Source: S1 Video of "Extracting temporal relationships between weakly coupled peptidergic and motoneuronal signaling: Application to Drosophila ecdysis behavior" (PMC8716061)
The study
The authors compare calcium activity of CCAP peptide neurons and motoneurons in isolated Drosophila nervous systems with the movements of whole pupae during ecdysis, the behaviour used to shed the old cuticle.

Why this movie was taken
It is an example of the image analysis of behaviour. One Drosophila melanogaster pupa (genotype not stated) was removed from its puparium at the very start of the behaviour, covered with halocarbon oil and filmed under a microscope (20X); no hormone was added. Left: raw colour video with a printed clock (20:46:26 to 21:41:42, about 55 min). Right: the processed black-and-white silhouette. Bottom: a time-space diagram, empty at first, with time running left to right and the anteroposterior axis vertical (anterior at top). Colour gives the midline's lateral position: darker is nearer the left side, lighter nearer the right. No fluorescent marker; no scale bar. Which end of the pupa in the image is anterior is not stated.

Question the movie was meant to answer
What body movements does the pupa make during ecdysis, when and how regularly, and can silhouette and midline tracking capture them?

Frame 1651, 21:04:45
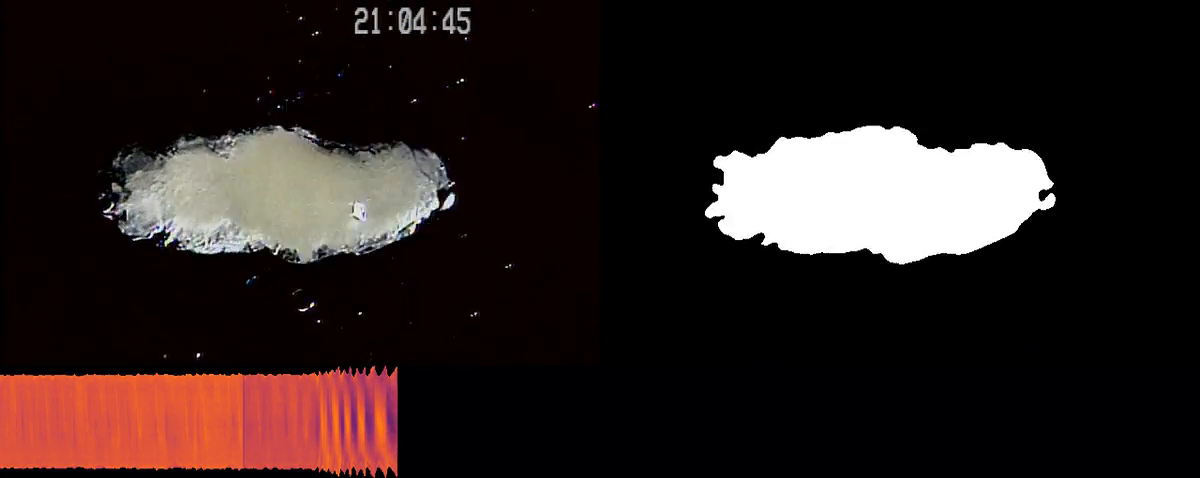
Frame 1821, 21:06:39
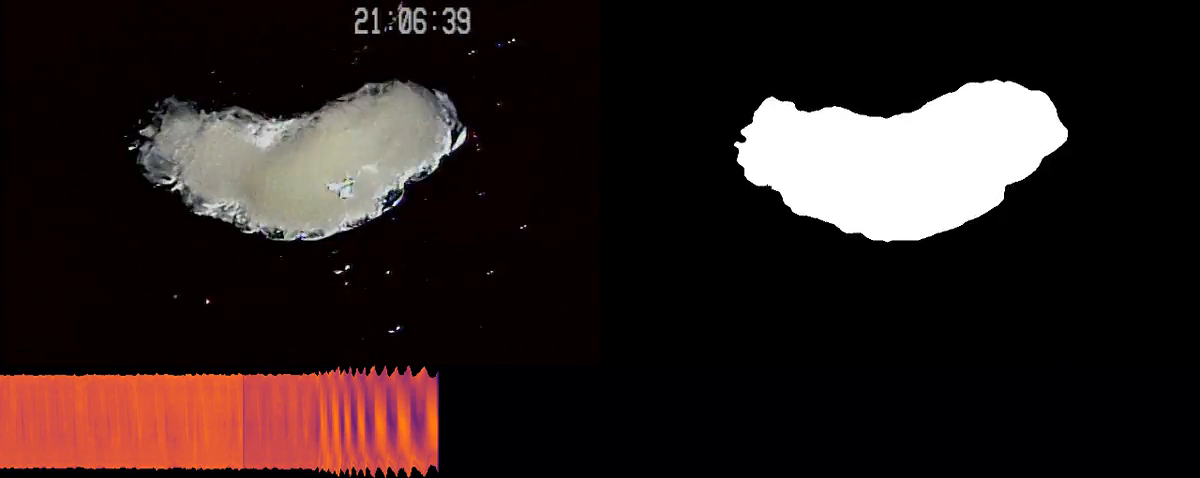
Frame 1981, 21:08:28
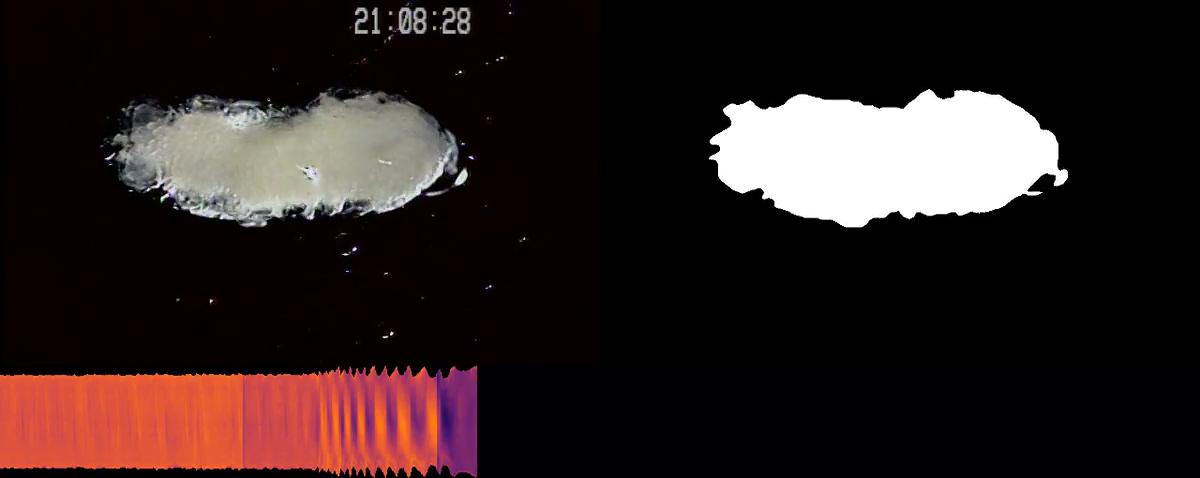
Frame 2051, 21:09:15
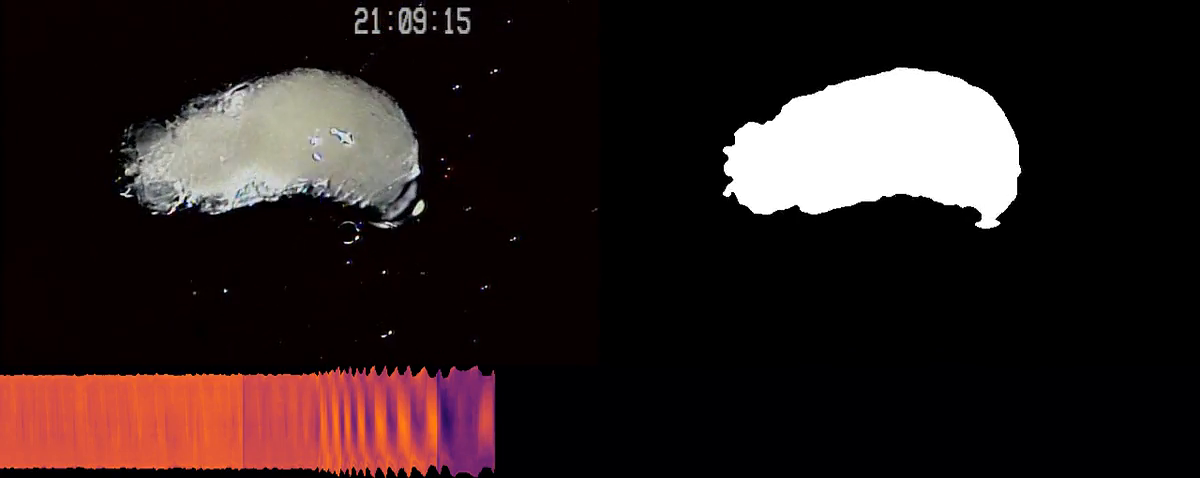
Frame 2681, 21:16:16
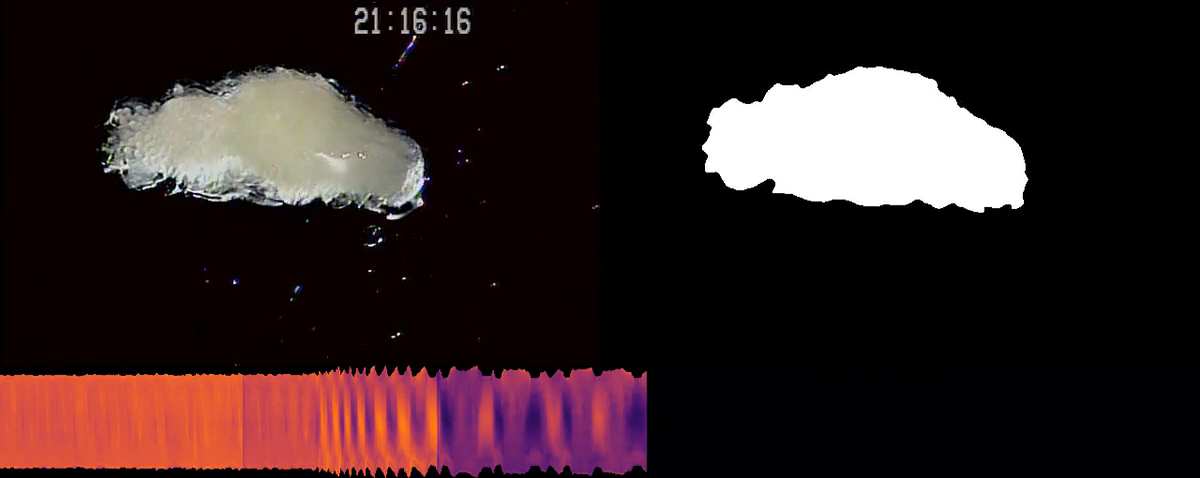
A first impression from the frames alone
Swing period grows roughly in proportion to time since swinging began. Seen, using times in my notes: same-side bends are about 30 s apart at onset (about 21:01), 60 s near 21:04:30, 85-90 s near 21:07, 3.3-3.5 min near 21:19, 4.1-4.2 min at 21:19-21:29, and 7.7, 8.4 and 10 min at the end. After the first minutes each interval is roughly a fifth to a quarter of the time since onset, with scatter at 21:09-21:16. Inference: bends may be spaced nearly evenly in log time. That would fit a drive decaying like 1/time, or a slowly rising threshold. It fits poorly with a fixed-rate oscillator or an abrupt change from ecdysis to post-ecdysis. If so, the late sparse bends may be the tail of the swing programme and need no separate phase.

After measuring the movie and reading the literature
Pupal swings slow gradually, without one simple law
In all six fly pupae examined, side-to-side moulting swings slowed over the first ten minutes with no detectable jump, but whether the slowing later levels off differs between animals and one proportional-to-time law does not fit the whole sequence.

Three tests the idea needs could not be run: comparison with CCAP-neuron calcium decay, tracking of other movies (none exist), and any manipulation of the cause. The whole-sequence proportional law was tested and came out against.

A Drosophila pupa sheds its old cuticle with rolling contractions, then left-right swings, then a long period mixing swings with straight body compressions. The first reader proposed that swing interval grows in proportion to time since onset, as if a drive decayed like 1/time, with no separate late phase.

The timings are right. Same-side intervals run from about 33 s at onset through about 200 s near 900 s to 501 and 586 s at the end, though not monotonically: 445 s precedes 258 s. In this pupa, 22 s + 0.21 x time fits better than exponential growth or three fixed periods; strict proportionality fits worst.

Fig 10c plots six pupae, this movie being the fifth row; its bends agree with mine to about 20 s. I read the other five by eye. The period lengthened within the first 350 s in 6 of 6, at least doubling in 5 of 6. From 100 to 600 s a ramp beats a two-level split at 350 s in 6 of 6, and a freely placed step in 5 of 5 testable. So the slowing crosses the authors' ecdysis/post-ecdysis boundary with no detectable jump, although a jump of 20-30% could hide.

Later the animals differ. After 1200 s growth is slower than proportional in 2 of 5 (r3, r4), still rising in 2 of 5 (r1, r2), undecided in the movie. Power, linear and saturating curves, and a ramp followed by two plateaus, predict held-out pupae about equally. The authors' fast and slow post-ecdysis subphases are therefore not refuted.

In this one pupa, late gaps between bends contain straight shortenings: 3 of 9 to 9 of 15 bouts depending on threshold, three confirmed by eye. The detector also marks three dips before swinging, and bout intervals from 600 s still rise at two of three thresholds. Replacement of bends by straight bouts is seen; that it explains all the late lengthening is not.

The paper plots the slowing and reports mean periods of 45.7, 76.4 and 187.3 s. PMC8331185 already says swings slow after head eversion. What is left is the measured early ramp hidden by the mean. Limits: six pupae, 6 s sampling, figure traces read by eye, overlapping left and right series.

Verdict: slowing confirmed; proportional growth only roughly and early; one-programme reading not established.

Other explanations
1) Interval proportional to elapsed time for the whole sequence (about 8%). For: slope near 0.9 between 100 and 600 s; r1 and r2 still rise late. Against: worse than a power law in 6 of 6; ratio falls to 0.12 and 0.14 in r3 and r4 after 3000 s; worst held-out-pupa error in the t>20 s test (0.55).

2) Power law with exponent about 0.65-0.7, or linear with an offset (together about 45%). For: linear is best in the movie; held-out error for t>100 s is 0.272 (power), 0.299 (linear), 0.274 (saturating). Against: levelling in r3 and r4.

3) Saturating growth (about 30%). For: lowest AICc pooled over the five other pupae (-330) and in r3 (-107). Against: in the movie and in r2 the fitted ceiling runs to infinity, i.e. no saturation; r1 and r2 rise late.

4) Ramp, then two post-ecdysis plateaus, as a hybrid with the paper's fast and slow subphases (about 15%). For: held-out error 0.281, close to the best. Not excluded.

5) Three constant periods taken literally (about 2%). Against: worse than a power law in 6 of 6, though close in r4 (-25.5 against -27.1), where free steps nearly tie with linear.

6) Exponential growth: held-out error 0.51 and 0.47 for t>20 and t>100 s, 0.38 for t>200 s. Poor in the first two.

7) Sampling, stage-shift or detection artefact: unlikely; movie and figure agree to about 20 s.

8) Mechanical or sensory slowing (head eversion, drying, oil): cannot be tested here.

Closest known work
Nearest: PMC8716061 (source, opened): same six pupae, slowing plotted in Fig 10 but reported as three mean periods.

PMC8331185 (Elliott et al. 2021, opened in passages): 'While initial Swings are rapid, they slow after head eversion', citing Kim et al. 2006; long interbout intervals in late P3. Same slowing in words; no interval-time function.

PMC5720592 (Diao et al. 2017, opened in passages): swings and stretch-compressions intermingle between Phases II and III; Rk-neuron oscillations slow in Phase 3; falling modulator levels suggested for the mixed phase. No 1/time law.

PMC4581697 and PMC5158135, opened in passages: mean contraction rates or phase durations only.

Kim et al. 2006 was not opened and may describe the slowing further. Left as new: only the quantitative form of the early ramp and the absence of a detectable step at ~350 s.

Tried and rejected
Could not be run: comparison with CCAP calcium decay (no raw traces, and different, isolated preparations); straight-bout counts in other pupae (no movies); any test of cause. Kymograph colour as tracker: rejected, stage shifts move its baseline. My first reading that levelling is general and r1, r2 undecided: withdrawn, since both rise after 1200 s. My first statement that the period more than doubles within ecdysis in every well-sampled pupa: corrected to at least doubling in 5 of 6. My first statement that late bout intervals show no trend: true after 1075 s only, not from 600 s. Pure proportionality and three constant periods: rejected as whole-sequence laws. Literature searches for a time-proportional burst interval found nothing relevant.

